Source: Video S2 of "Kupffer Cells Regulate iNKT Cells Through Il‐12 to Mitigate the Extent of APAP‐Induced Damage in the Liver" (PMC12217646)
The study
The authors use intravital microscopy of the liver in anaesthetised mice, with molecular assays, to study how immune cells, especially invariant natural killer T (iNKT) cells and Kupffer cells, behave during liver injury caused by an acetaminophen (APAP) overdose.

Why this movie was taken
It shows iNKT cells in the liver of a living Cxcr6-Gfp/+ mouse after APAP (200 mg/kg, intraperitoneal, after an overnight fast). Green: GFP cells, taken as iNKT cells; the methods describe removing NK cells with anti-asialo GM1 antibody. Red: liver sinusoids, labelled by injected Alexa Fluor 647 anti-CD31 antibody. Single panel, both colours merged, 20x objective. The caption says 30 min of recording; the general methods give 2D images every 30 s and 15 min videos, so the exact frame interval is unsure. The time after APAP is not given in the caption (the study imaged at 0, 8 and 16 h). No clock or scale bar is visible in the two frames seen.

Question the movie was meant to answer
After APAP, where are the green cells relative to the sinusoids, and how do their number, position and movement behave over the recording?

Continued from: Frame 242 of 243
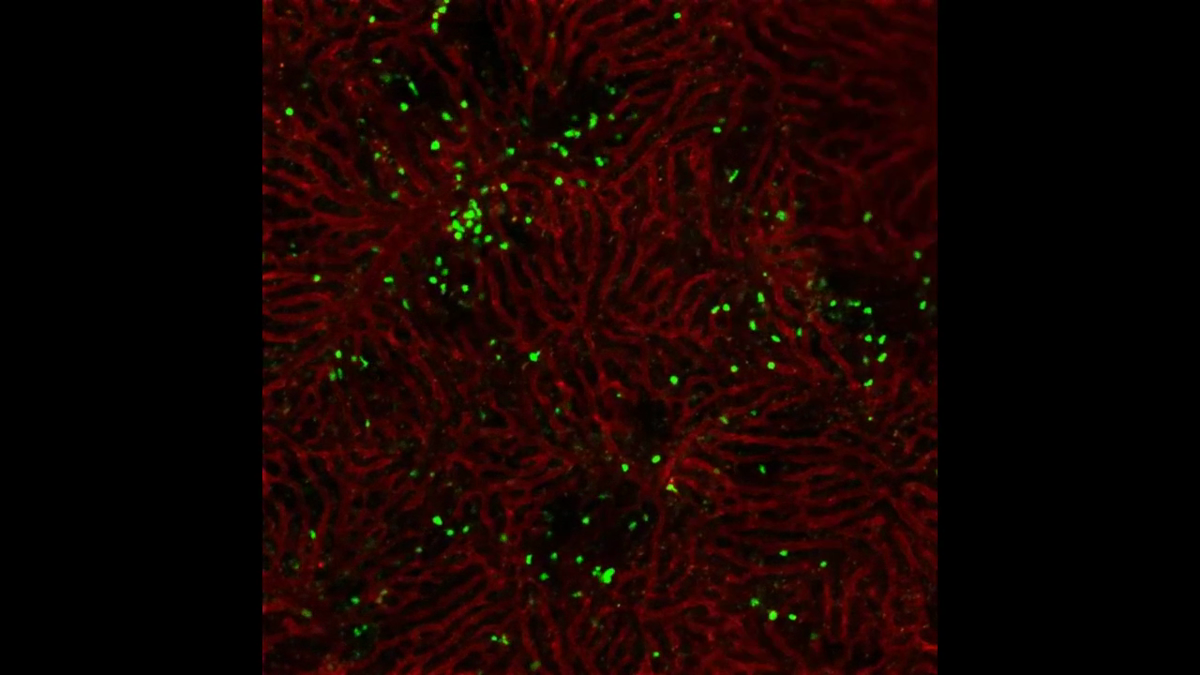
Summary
Hepatic sinusoids carry blood between hepatocyte plates, and lymphocytes can patrol or adhere inside them. Known biology says APAP injures hepatocytes around central veins first, but hepatocytes are unlabelled here. The recording starts at frame 120, after a title card; its 62 distinct images, each shown twice, give 30 min at the stated 30-s interval.

Most GFP cells held their sites: of about 100 cells followed through most of the recording, about 80 never strayed more than roughly one cell width. Many still changed shape, so adhesion did not stop their actin machinery. A minority crawled, mostly at about 5 to 7 µm per min if a compact cell is 8 µm wide. One cell beside the lower hub moved in by 134 (3.5 min), out by 168 (12 min), in by 196 (19 min), out by 222 (25.5 min) and in again by 242 (30 min). Of three compact cells over sinusoids, two held for the whole 30 min; the third held until about 216 (24 min), slid, and was gone from its site by 224 (26 min). Clumps opened and closed, and several groups persisted.

The CD31-labelled network kept its layout. Abrupt local losses reversed with focus (206–208, 236–242), while the slower overall dimming, about 30% by the end, probably reflects bleaching, though antibody loss is possible.

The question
GFP cells lie singly along sinusoids and in groups within or beside weak-CD31 patches (frame 120). Whether those patches are portal, injured or out of focus is unresolved, so no cell can be called extravascular in this 2D view; a companion 3D movie is presented by the authors as showing cells outside sinusoids. Number changes little, at about 140 to 150 detectable cells at start and end, with a brief dip at 218–220 caused by lost focus. A few cells crawl into or out of groups (136–164, 178–214), but net recruitment during the recording is not shown; the groups were already there.

Movement is clearest. About 79% of cell sites are still occupied after 5 min, against about 29% in the study's untreated liver, where many cells travel along sinusoids. Cells are also more grouped here than there. This fits arrest after APAP, as activation is known to cause (PMC7527534), but it compares one recording of each, detection differs between them, the time after APAP is unstated, and CXCR6-GFP does not mark iNKT cells alone.

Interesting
1. Some crawlers shuttle. The cell beside the lower hub makes two full out-and-back trips of roughly 13 min each, turning back at the hub; a cell on the adjoining sinusoid does so over a shorter range, and one below the dense group also retraces its path. In burn injury, iNKT cells first approach the lesion and make U-turns at its border (PMC7527534); weak adhesion, a blocked vessel or changing flow could also confine them. Confidence is high for reversal, low for cause. Test with 3D tracking, a flow tracer and a death dye, with LFA-1/ICAM-1 blockade.

2. Groups last while contacts inside them change: the left clump loosens and regroups (160–242), and the compact cluster below the lower dark patch persists (120–242). They might gather around Kupffer cells or other antigen-presenting cells, or in portal niches. Confidence is moderate for persistence, low for cause. Label Kupffer cells, portal tracts and central veins, and block CD1d.

3. A cell adherent for about 24 min leaves between 222 and 224, and a similar cell appears about four cell widths away against another GFP cell. It may have detached, drifted with flow and re-adhered, or been replaced by a different cell. Confidence is high for the departure, moderate for the link. Imaging at one frame per second with a plasma tracer would settle it.

